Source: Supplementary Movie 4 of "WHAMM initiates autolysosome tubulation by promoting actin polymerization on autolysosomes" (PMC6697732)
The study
The authors starve cultured normal rat kidney (NRK) cells to induce autophagy. They study autolysosome reformation, the later stage in which lysosomal membrane is recycled from autolysosomes (autophagosomes fused with lysosomes), and test whether WHAMM, an actin nucleation promoting factor, and branched actin have a role in it.

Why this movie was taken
To follow actin and LAMP1-positive compartments together in living cells. Wild-type NRK cells express GFP-LifeAct (green, labels filamentous actin) and LAMP1-mCherry (red, labels lysosomal and autolysosomal membrane); LC3 is not labelled here. Cells were filmed by live confocal microscopy after 8 h of starvation. Single merged panel; the white arrow points to a LAMP1-labelled structure to follow. The printed clock runs from 0 to about 2 min 48 s over 20 frames (about 9 s apart if evenly spaced). A scale bar is drawn, but its length is not given in the available text.

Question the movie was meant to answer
How is the actin signal distributed relative to the LAMP1-labelled compartments, and does this change over time?

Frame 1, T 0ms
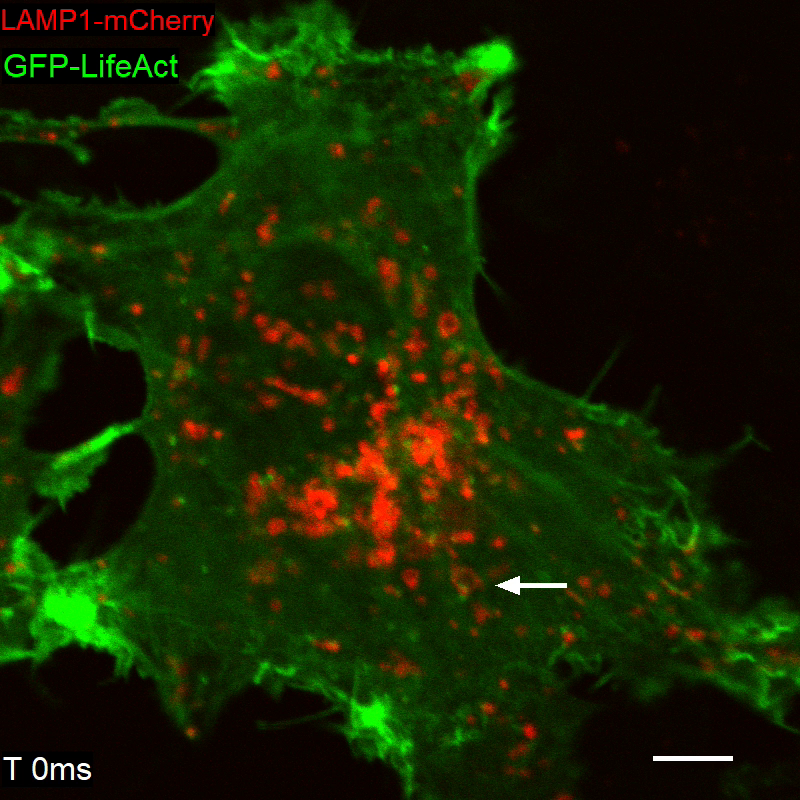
This starved NRK cell is digesting its own cytoplasm and, at 8 h, is probably well into the stage when it also rebuilds its lysosomes. Starvation shuts down mTORC1 and autophagosomes fuse with lysosomes, which uses up the free lysosome pool. In other work, nutrients released by digestion later reactivate mTORC1, and autolysosomes then extrude membrane tubules, with PI(4,5)P2, clathrin and the kinesin KIF5B (PMC7773396), that pinch off as proto-lysosomes. The question here is whether branched actin, nucleated by Arp2/3 under WHAMM, helps shape that membrane.

LAMP1 sits in the limiting membrane, so the larger compartments appear as rings around an unlabelled lumen. Most crowd into a central cluster, probably near the microtubule-organising centre, with smaller ones scattered outward. Some are swollen enough to be autolysosomes, though without LC3 this is not certain. One elongated LAMP1 profile could be a tubule or a row of vesicles.

Most filamentous actin is cortical, in ruffles, filopodia and dense peripheral foci. Fainter LifeAct puncta lie beside or over some LAMP1 compartments. The arrowed ring carries a little LifeAct, already one-sided: it sits at the rim facing away from the cluster and the rest is nearly bare. One frame cannot separate actin assembled on that membrane from chance overlap; persistence as the compartment moves would.

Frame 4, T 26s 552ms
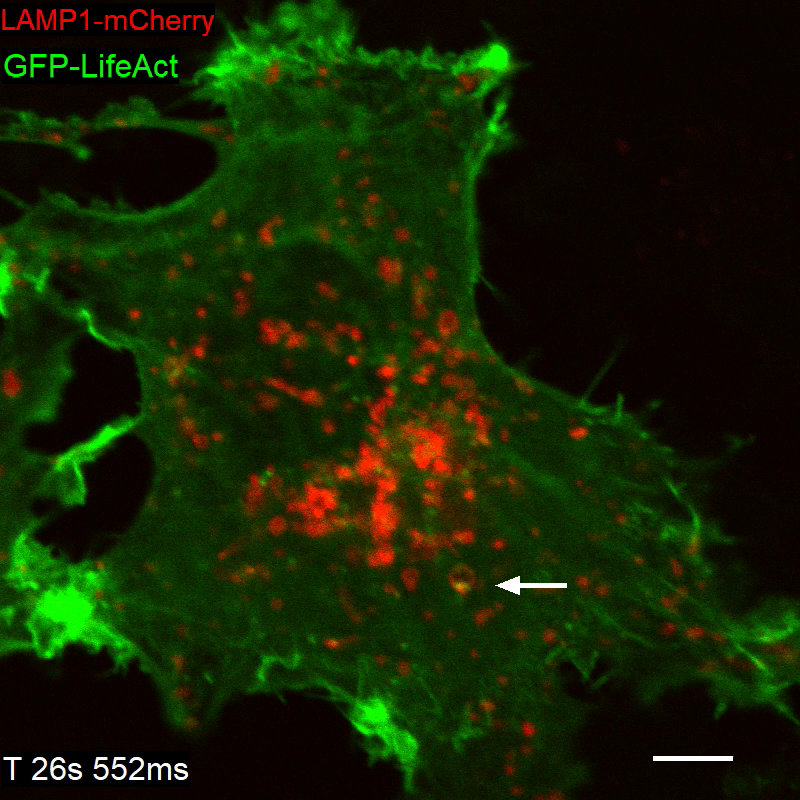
The arrowed compartment is building up actin on one part of its membrane. LifeAct roughly triples by 27 s and gathers into a compact patch on the rim facing away from the central cluster, where LAMP1 also brightens. The ring shifts by about a third of its diameter and the patch goes with it, so chance overlap is less likely. Local nucleation, probably by Arp2/3, would explain a patch instead of an even coat, but LifeAct cannot reveal the nucleator, and a focus change could exaggerate the gain because LAMP1 brightens there too. A faint LAMP1 spur leaves the rim beside the patch at 9 to 18 s and has nearly gone by 27 s; it could be a short tubule or a passing vesicle.

A LAMP1 compartment with weaker LifeAct, out toward the large peripheral actin focus, briefly makes a longer one. At 18 s a thin LAMP1 process runs from it toward the cell edge, with fragments beyond, and by 27 s it has gone. Retraction, scission or vesicles passing in a row would all fit. A separate LAMP1 rod now lies beside this compartment. At the edge of the cluster, actin encircles a small body, clearest at 9 to 18 s, that seems to have little LAMP1 of its own and may be an endosome.

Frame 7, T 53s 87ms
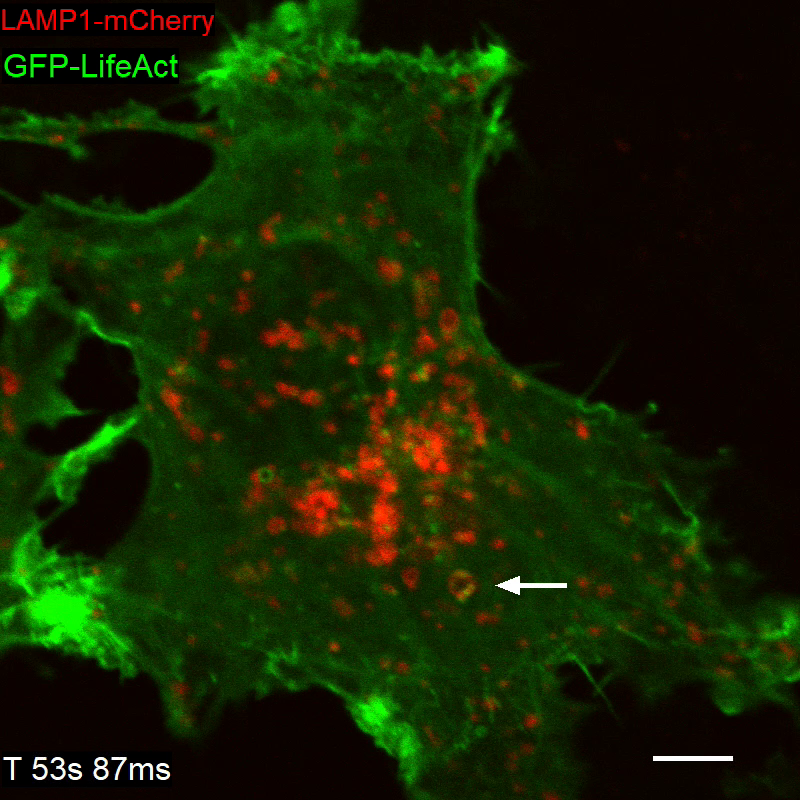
Actin on the arrowed compartment is shifting around the rim without increasing. The total LifeAct there stays near its 27 s level, but the main patch has moved by roughly 55 degrees along the membrane, still on the half facing away from the cluster, and the rim it left is now nearly bare. A second, fainter patch has strengthened on the opposite rim, so by 53 s about half of the ring carries LifeAct, as patches and not as a coat. The LAMP1-rich sector turns partly in the same direction, so rotation of the whole compartment explains this as well as filament loss at one place and assembly at the next. Nearly a minute of association still argues for actin held on this membrane. No tubule leaves the patch.

A LAMP1 body beside the nucleus has also gained a LifeAct spot, bright at 44 and 53 s; new assembly or an arriving actin-coated vesicle would both fit.

The LAMP1 rod below the cluster keeps its place and most of its length to 44 s, then fades to a smear, which suits loss of focus better than steady retraction. The elongated profile has lost its thin end and resolved into two adjacent bodies, either tubule fission or touching vesicles separating. The small actin ring persists with little LAMP1, so actin coats are not confined to strongly LAMP1-positive compartments.

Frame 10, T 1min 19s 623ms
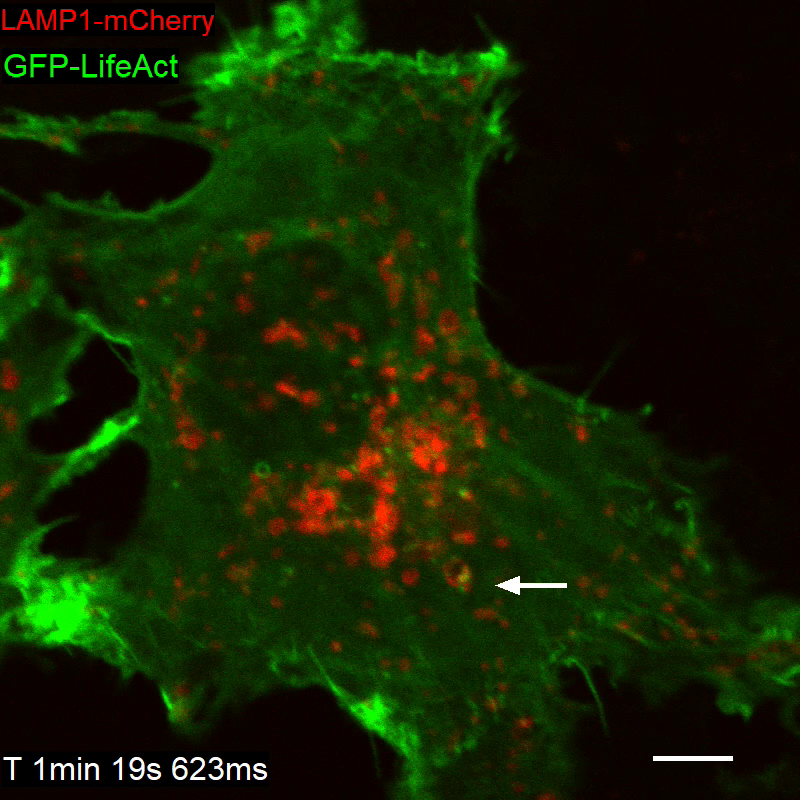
Actin is travelling with the arrowed compartment, which strengthens the case that it is held on that membrane. Between 62 and 80 s the LAMP1 ring moves by about half its diameter toward the central cluster and its LifeAct comes along. LifeAct makes its longest arc at 62 s, then from 71 s gathers on the side facing away from the cluster, with little change in amount. LAMP1 brightens on that side too, so the compartment may have rotated, or one membrane domain may carry both.

A second compartment now recruits actin. A small LAMP1 body just below the cluster has almost no LifeAct at 53 s, a trace at 62 to 71 s and a bright cap at 80 s, on the side toward the cluster. Fast local assembly would fit, as would docking of an actin-coated vesicle. The spot on the LAMP1 body beside the nucleus has faded by 71 s, so some actin contacts last only tens of seconds.

The LifeAct-bearing compartment near the peripheral focus repeats its earlier behaviour. At 71 s a thin LAMP1 process runs from it toward the cell edge, reaching a small LifeAct punctum already there at 62 s; by 80 s only fragments remain beyond the body. Reuse of one microtubule track would explain the repeat, and scission or passing vesicles could leave fragments. The shaft carries little LifeAct. The LAMP1 rod nearby is visible again in the same place, and the LAMP1-poor actin ring persists.

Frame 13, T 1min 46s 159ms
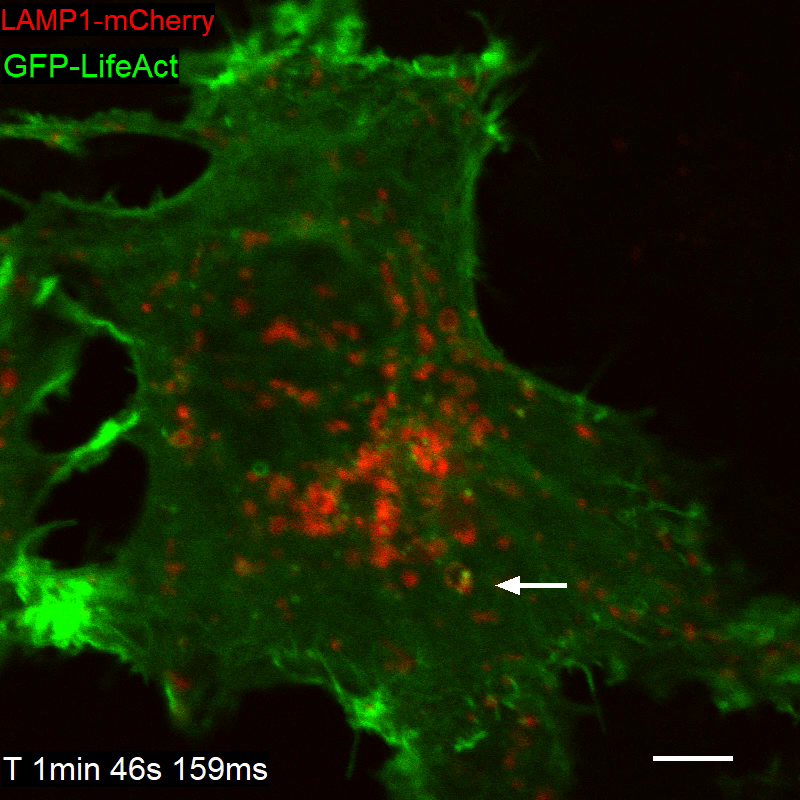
Actin on the arrowed compartment has settled into one compact, strengthening patch. LifeAct rises by about a third between 80 and 106 s and stays on the side facing away from the cluster, while most of the remaining rim is thin in both markers. Next to the patch, LAMP1 membrane is swelling into a bulge, with a short spur at 88 s. A membrane domain that keeps recruiting filaments, perhaps through a local nucleator, would fit; a small actin-coated vesicle docked there would look similar. In other cells, Arp2/3 and actin are confined to the neck of endosomal buds (PMC9274145), so actin beside a bulge is plausible, but no long tubule forms here.

The small LAMP1 body below the cluster keeps its bright actin cap throughout this interval, so a lasting one-sided patch is not peculiar to the arrowed compartment.

Elsewhere, LAMP1 membranes are separating and rejoining. The string beside the nucleus, nearly continuous until 97 s, has broken into distinct bodies by 106 s, with LifeAct near the lower body and among the upper fragments. The elongated profile swells at its thick end at 88 s; at 97 s its neighbour has an extra piece on the facing side, and by 106 s that is gone. Transfer of a piece or a passing vesicle could explain this, and contact with LifeAct cannot show that actin drove either change. The LAMP1-poor actin ring persists.

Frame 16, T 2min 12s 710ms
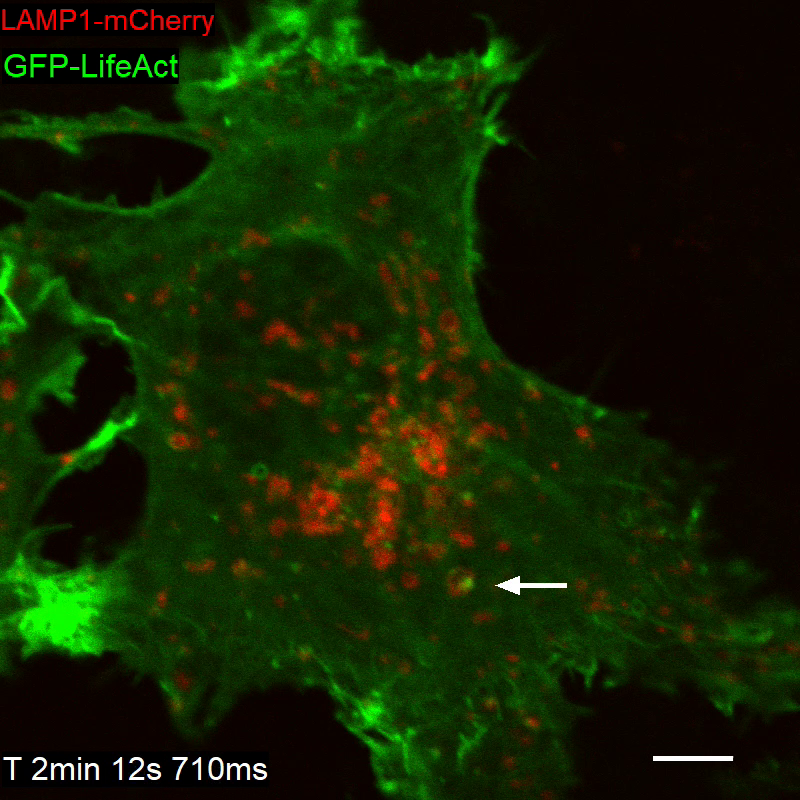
The arrowed compartment is still holding its actin on one side, about a minute after the patch took up that position, and LifeAct is a little stronger than at 106 s. This favours a lasting membrane domain over a brief burst of assembly. The LAMP1 bulge beside the patch grows to its largest at about 124 s, as a pointed corner, then flattens by 133 s, when LAMP1 is spread along the lower rim instead. The actin patch therefore does not simply follow LAMP1 density. The bulge could be a tubule that failed to extend, or a neighbouring vesicle that touched and left; rotation or a docked actin-coated vesicle could also contribute. The small LAMP1 body below the cluster has kept its actin cap for more than 50 s.

LAMP1 membrane is moving quickly elsewhere. Near the large peripheral actin focus, a row of bodies lines up at about 124 s; by 133 s an elongated one lies beside the LifeAct-bearing compartment and another is left behind. Microtubule motors probably drive this, and moving vesicles explain it as well as a fragmenting tubule. The beaded profile over the nuclear region now looks more evenly continuous, weakening the case that its earlier gaps were scission. The LAMP1-poor actin ring persists almost in place.

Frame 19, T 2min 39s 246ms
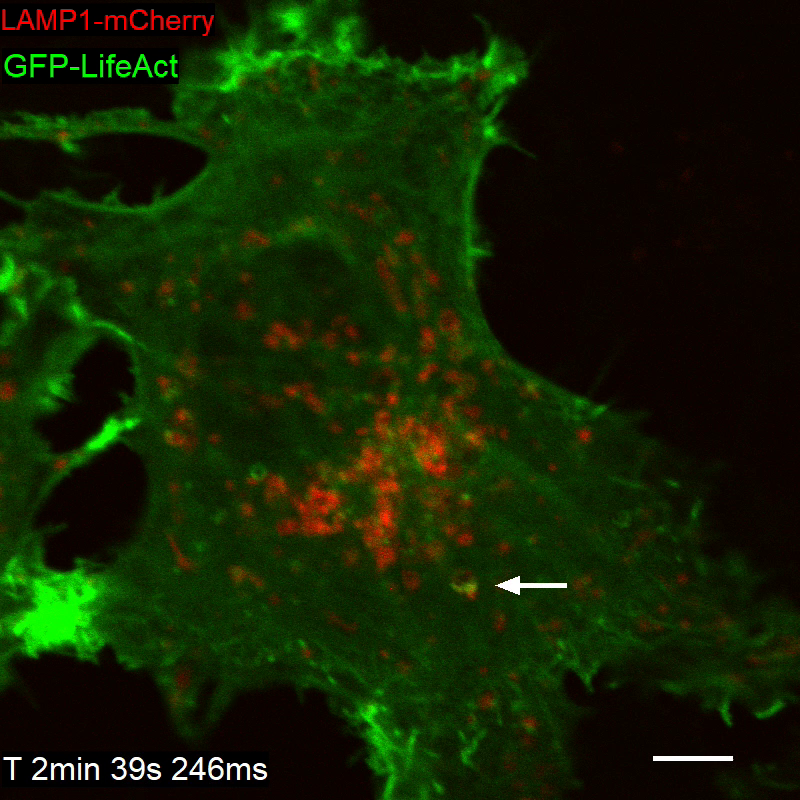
Two LAMP1 compartments near the large peripheral actin focus are drawing out membrane. The elongated body there bends by 142 s and extends a thin tubule toward the nuclear side by 150 s, the clearest in this movie. At 159 s it still tapers from a wider base, and its persistence and attachment argue against a passing vesicle. A kinesin pulling along a microtubule probably extends it. LAMP1 fragments lie beyond its tip, but scission is unproven. LifeAct does not coat the shaft. One LifeAct punctum touches or lies close to its base at 150 and 159 s, which would suit actin at a tubule neck, but free puncta are common enough here for chance contact. The LifeAct-bearing compartment beside it also has an arm, longest at 150 s; its LifeAct, bright at 142 s, stays on the body and not along the arm.

On the arrowed compartment, actin has shifted from the side facing away from the cluster to a crescent along the lower rim, and the LAMP1-rich bulge beside it has returned. Rotation or local filament turnover could explain this; no tubule follows. LifeAct also strengthens on one side of a LAMP1 ring beside the nucleus, another sign that one-sided actin is a recurring arrangement.

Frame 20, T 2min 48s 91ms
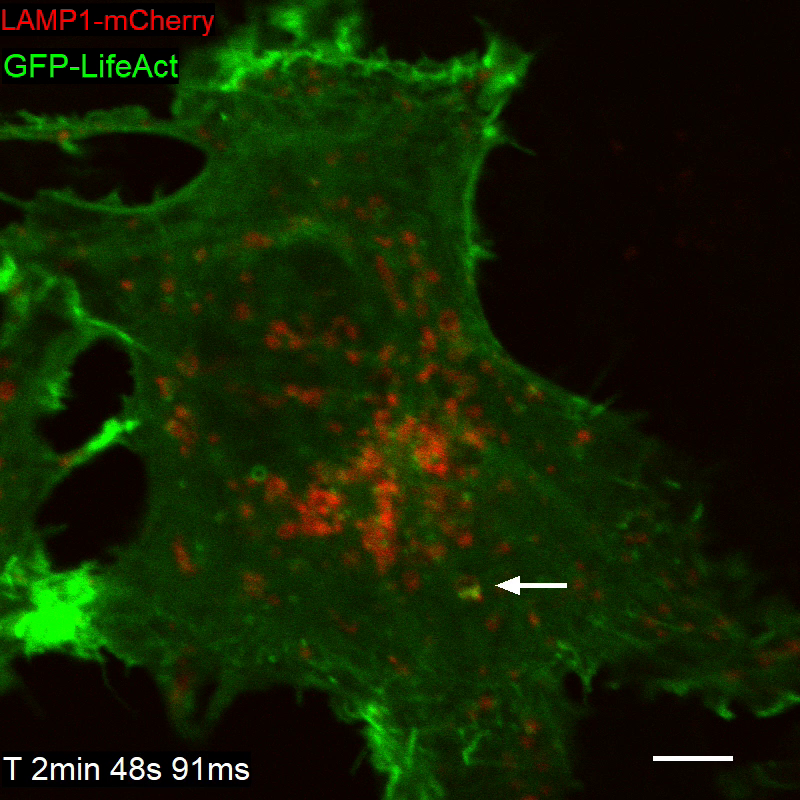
The tubule near the large peripheral actin focus has pulled back instead of visibly pinching off. Its thin process has shortened into a thicker, elongated LAMP1 body, and the fragments beyond its tip are no longer visible. Loss of motor pulling would let membrane tension retract it, although a fragment leaving the focal plane could hide scission. The LifeAct punctum by its base has gone too. The LifeAct-bearing compartment nearby has also withdrawn its arm and rounded up, shifting toward a small LAMP1 body that has lain there since the start, so nothing suggests that it divided.

The arrowed compartment keeps its actin on the lower rim, next to a LAMP1-rich corner, and forms no tubule. Its LifeAct is now nearly five times the starting amount, while LifeAct across the cell has barely changed, so the gain is local. The small LAMP1 body below the cluster still has its actin cap. Over the movie, then, actin associates with a subset of LAMP1 compartments as lasting but shifting patches, while many others show little. That fits local filament turnover on the membrane, but this movie cannot show that WHAMM nucleates it or that it drives tubulation. The LAMP1-poor actin ring persists.

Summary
Starved cells fuse autophagosomes with lysosomes, then, in other work, recover lysosomes by pulling tubules from autolysosomes. Branched actin is a candidate for shaping that membrane. In this NRK cell, LAMP1 compartments stay clustered, probably around the microtubule-organising centre, while smaller ones move through the periphery and cortical actin keeps remodelling. The arrowed LAMP1 ring starts with little LifeAct, gains a patch on its side facing away from the cluster by 27 s, and moves with it. The patch shifts around the rim from 27 to 71 s without growing, then strengthens there to about 133 s and ends along the lower rim (159–168 s), with nearly five times the starting LifeAct. A LAMP1 bulge beside the patch grows to 124 s, flattens and returns, but no long tubule forms. A second, smaller LAMP1 body gains an actin cap at about 80 s and keeps it. Thin LAMP1 processes appear briefly near the large peripheral actin focus at 18 and 71 s. The clearest tubule extends there at about 150 s with no LifeAct along its shaft, and shortens by 168 s. LAMP1 cannot distinguish autolysosomes from lysosomes or late endosomes.

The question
The movie answers this partly. Actin is concentrated in the cortex, and only a minority of LAMP1 compartments, roughly one in five of those resolved, carries clear LifeAct, as patches instead of an even coat. The distribution changes: the arrowed patch grows, moves around the rim and strengthens; another compartment gains a cap within about 20 s; and a LifeAct spot on a third, beside the nucleus, lasts under half a minute. Persistence and movement with the ring support real association. Rotation, focal drift or a docked actin-coated vesicle could explain some of the changes. The paper's companion movie shows GFP-WHAMM as a similar one-sided patch on a LAMP1 body, at times at the base of a process. This movie itself does not show whether WHAMM or Arp2/3 makes the actin, or whether actin drives tubulation or scission.

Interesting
1. A small actin ring with little LAMP1 persists at the cluster edge from about 9 to 168 s. It may be an endosome or macropinosome, so actin coats may not be specific to lysosomal membrane. Confidence is high for the ring, low for its identity. Test with Rab5, Rab7, LC3 and dextran uptake.

2. Actin on the arrowed compartment stays for minutes, changes position and lies beside a LAMP1 bulge that comes and goes, suggesting a membrane domain that starts buds without always extending them. In other cells, Arp2/3 and actin confined to the bud neck mark where endosomes divide (PMC9274145). Confidence is moderate for the patch and low for the bud, because rotation or a touching vesicle could mimic it. Test with fast volumetric imaging, LifeAct photobleaching recovery, tagged WHAMM and Arp3, and acute Arp2/3 inhibition.

3. The clearest tubule shortens without visible scission, and the thin processes at 18 and 71 s each vanish within one frame interval. Tubules may often fail to pinch off. A LifeAct punctum lies by the base of the clearest one at 150–159 s, but may be there by chance. Confidence is low, because focal drift and mCherry bleaching could hide fragments. Test with faster 3D imaging of LAMP1, actin, clathrin and dynamin 2, scoring tubule fate against actin at the base.

